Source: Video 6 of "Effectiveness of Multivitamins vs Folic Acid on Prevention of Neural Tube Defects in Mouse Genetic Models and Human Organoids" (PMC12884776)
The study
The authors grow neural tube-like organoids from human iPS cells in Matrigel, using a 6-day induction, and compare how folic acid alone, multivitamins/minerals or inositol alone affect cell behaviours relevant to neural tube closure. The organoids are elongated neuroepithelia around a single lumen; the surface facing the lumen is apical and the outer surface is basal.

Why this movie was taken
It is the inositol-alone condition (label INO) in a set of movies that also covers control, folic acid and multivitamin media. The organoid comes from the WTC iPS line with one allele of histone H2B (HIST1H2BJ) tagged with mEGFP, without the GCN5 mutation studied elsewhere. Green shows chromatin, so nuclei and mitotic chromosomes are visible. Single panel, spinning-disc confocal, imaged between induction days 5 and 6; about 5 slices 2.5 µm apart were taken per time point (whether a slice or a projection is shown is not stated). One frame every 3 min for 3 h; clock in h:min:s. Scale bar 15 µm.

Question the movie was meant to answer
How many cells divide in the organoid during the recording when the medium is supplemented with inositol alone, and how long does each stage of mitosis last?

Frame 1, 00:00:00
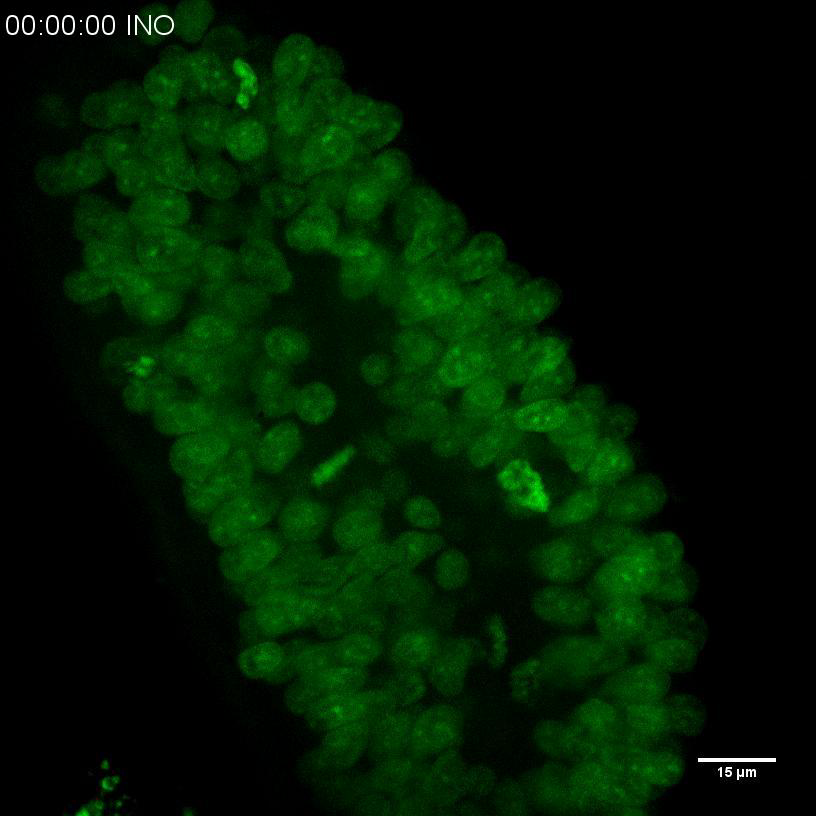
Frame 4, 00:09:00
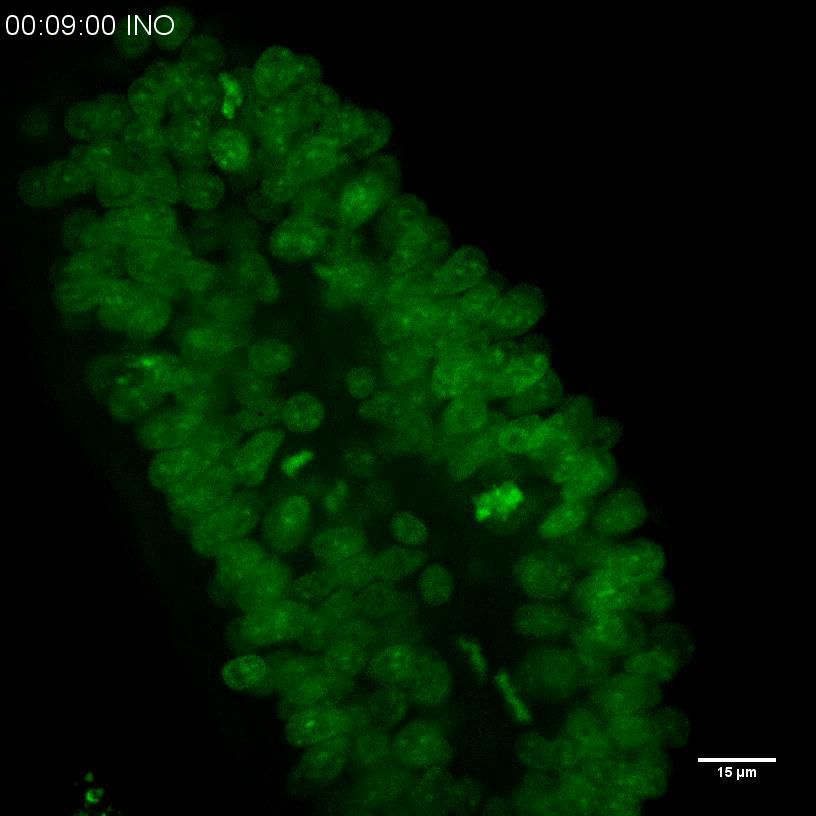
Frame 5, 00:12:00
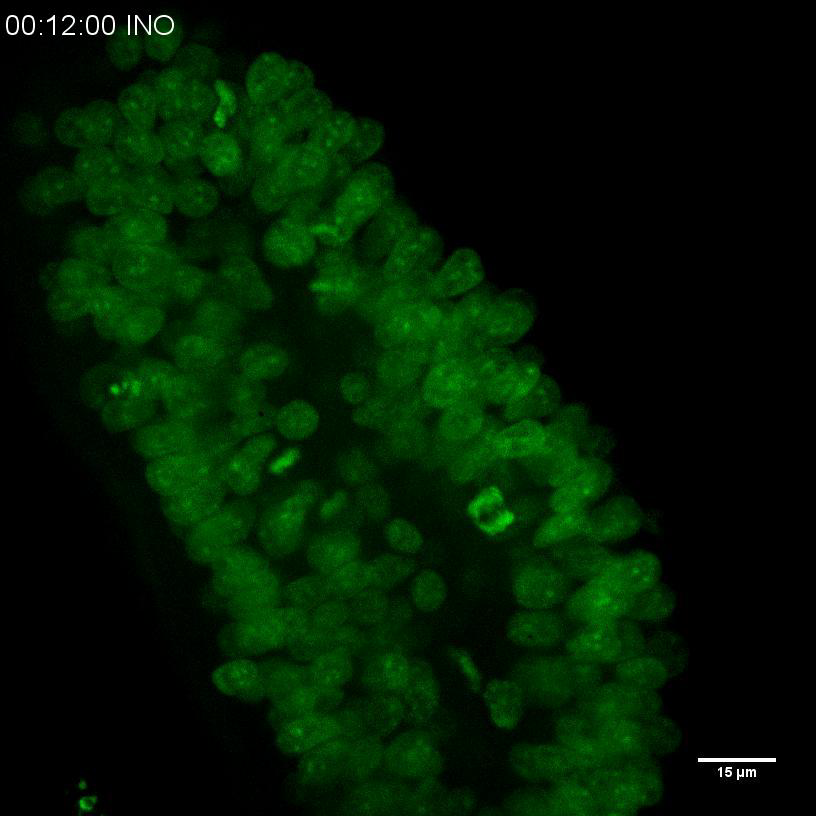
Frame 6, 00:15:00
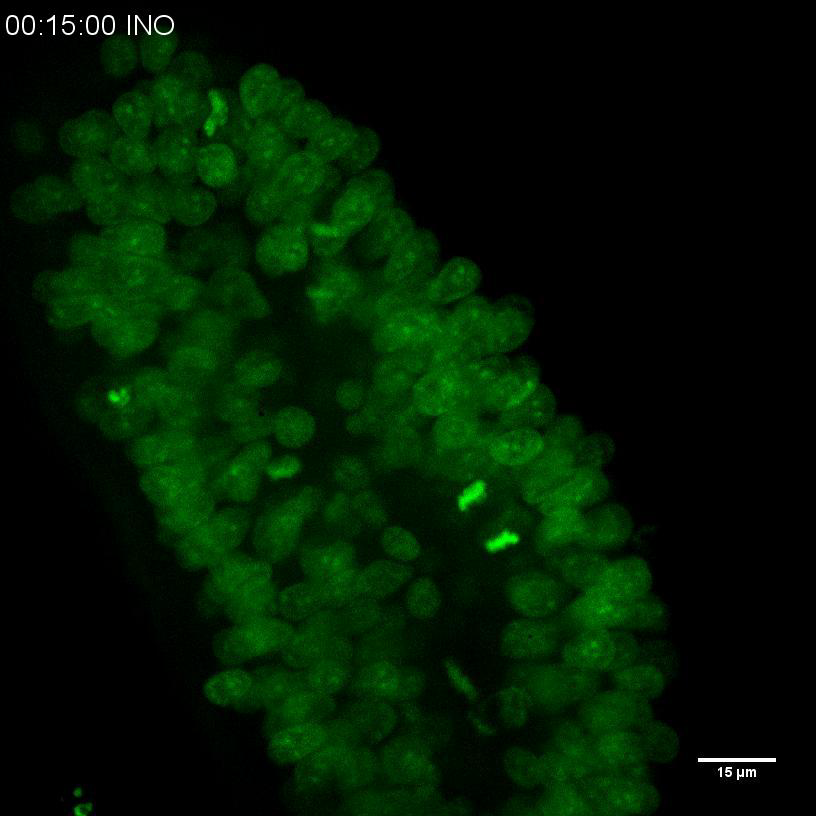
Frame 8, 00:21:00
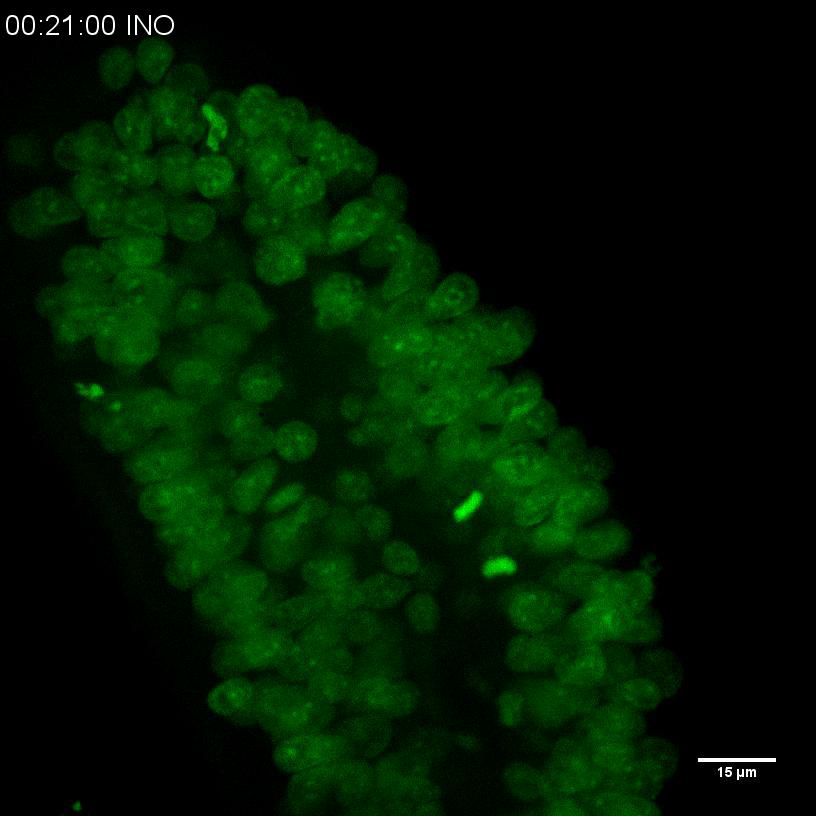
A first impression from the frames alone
Divisions are front-loaded: mitotic entry may fall after imaging starts. Seen: by the earlier notes, four clear anaphases and one probable one occur in the first 18 min. Only four clear and about three probable ones follow in the remaining 162 min. About five cells are already in mitosis at frame 1. Inference: with mitosis lasting about 30-45 min, five mitotic figures at steady state would give roughly 20 or more divisions in 3 h, well above the dozen or so counted. Possible causes are a light-induced G2 delay, recovery from handling or a medium change, focal drift away from the apical surface, a cohort of partly synchronous progenitors, or chance from small numbers. This matters because the movie was taken to count divisions per condition, and a decline during recording would distort that count.

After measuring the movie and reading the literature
Early burst of divisions is probably chance
Five of about twelve divisions in this human neural-tube organoid movie fell in the first 24 minutes, but new divisions then started at a low, flat rate, and none of five other movies opened has its busiest time at the start, so chance, choice of clip and early drift are likelier causes than the medium or light damage, though none of these causes was tested.

What cannot be settled here comes first: no z-stacks, no replicate wild-type inositol movie and no light dose are available, so no cause was tested. The contrast concerns one organoid.

The first reader is right about what is seen. Five cells along the lumen are in mitosis when the movie opens, and all five have separated their chromosomes by 24 minutes. I find about seven more anaphases in the remaining 156 minutes, five clear and two probable, one of them on the right wall looking like debris until its plate splits at frames 55-56. So 5 of about 12 divisions are early. Envelope breakdown to anaphase takes about 27-39 minutes; five mitoses at one instant would imply about 26 entries in three hours, against seven or eight seen.

A decline during imaging does not follow. New entries per 36 minutes run 1, 2, 1, 2, 1: low but flat. The contrast rests on one snapshot of five cells. Tests disagree. Against a constant rate, the Poisson probability is 0.014-0.024 and the binomial 0.036-0.051, and the first entry appears only at 33 minutes. For chance, the rate-ratio interval, about 0.8-0.9 to 11-13, includes 1, and a cluster this tight in some 18-minute window has probability 0.15. I weigh the second pair more, because the early window was noticed first and tested afterwards.

None of five other movies is busiest at the start: control late, folic acid near one hour, multivitamin rising, mutant inositol late; wild type dips at 30 minutes and recovers. These are approximate, unblinded counts. A rejected automated detector did fall early in the inositol and control movies.

Two features may help explain the clip. The organoid slides about 10 µm in the first 36 minutes and the image changes faster then, which could hide later divisions but cannot create the early five. And the paper's inositol still in Figure 5a matches the opening minutes, arrows on those five cells; I infer, without proof, that a busy stretch was chosen. A sixth arrow marks a bright body that never divides in three hours, probably a dead nucleus.

The paper plots no divisions against recording time; its normalised count is generally over nine hours. The nearest paper opened reports light-prolonged mitosis on the same microscope model and cites inhibition of entry by 488 nm light; later mitoses here are not longer. My conclusion is a real but weak cluster, most likely chance with clip choice and settling. Entry times from full stacks of the inositol organoids would decide it.

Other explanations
1. Focal or field drift lowers later detection (contributes; main cause about 20%). For: about 10 µm drift, lower early correlation, M3 fading and its daughters reappearing f7-10, bottom strip lost. Against: the loss is only about 8% of field height, later mitoses are still seen along the same lumen, sharpness is stable. Axial shift cannot be measured from one displayed plane.
2. Light-induced block of mitotic entry (about 7%). For: 488 nm light is reported to inhibit entry by dose (stated); first entry here at 33 min; the nominal P values above. Against: entries are flat afterwards, breakdown-to-anaphase does not lengthen (M12 and M13 about 27-39 min; M7 39, M8 about 32), and 0 of 5 other movies is busiest at the start. Dose not given.
3. Partly synchronous local cohort (about 8%). For: M3 and M4 are neighbours. Against: M1, M2 and M5 are spread along the lumen; a second burst could not be expected within 3 h, so this is largely untested.
4. Recovery from medium change or dye loading (about 5%). Methods describe 1 h SPY555-actin before imaging. Untested; no matching fall across the other five movies.
5. Inositol effect on entry (under 3%). Inositol was present for days, so an acute fall at clock zero is not expected; no replicate.
Causes overlap, so the figures need not sum to 100.

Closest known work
Nearest: PMC10620154 (opened, passages): RPE1 cells on the same microscope model (CV1000), 488 nm, every 3 min for 12 h; high light prolongs mitosis, more for cells entering later; its introduction states that 488 nm inhibits mitotic entry in a dose-dependent manner (citing Douthwright and Sluder 2017, not opened). Same: instrument model, interval, H2B label. Differs: dose-controlled, monolayer, and reports prolongation, not seen here. Left as new: nothing established; only an unexplained cluster in one organoid.
PMC12738901 (opened, passages): light delays mitotic rounding by dose; blue 475 nm only at the highest dose, 60 J/cm2. Differs: CHO cells, known dose.
PMC8718804 (opened, passages): no significant mitotic delay detected under blue light in PC3 cells.
PMC10570144 (opened, passages): live chick and cultured human neuroepithelium; asynchronous nuclear displacement of individual cells.
PMC11567556 and PMC5007458: title and opening only. A search on neuroepithelial mitotic waves returned no matching title.

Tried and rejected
An automated condensed-chromatin detector was set aside, although its trend goes partly against my reading: in the inositol movie it fell from 16.5 objects per frame in the first 18 min to 7.3 by 36-54 min, and in control from 9.0 to 5.5 before returning to 9.2; folic acid and wild type were irregular, multivitamin rose. It failed validation: it counted 6-16 objects where at most five mitoses are visible and missed the mid-movie peak plain by eye in the folic acid movie. Bleaching as the cause was rejected. Loss of the early cells from the field was rejected: with about 60 px of drift they remain inside. A bright streak on the right wall at f43-54, first thought to be debris, proved to be a real division (M13).

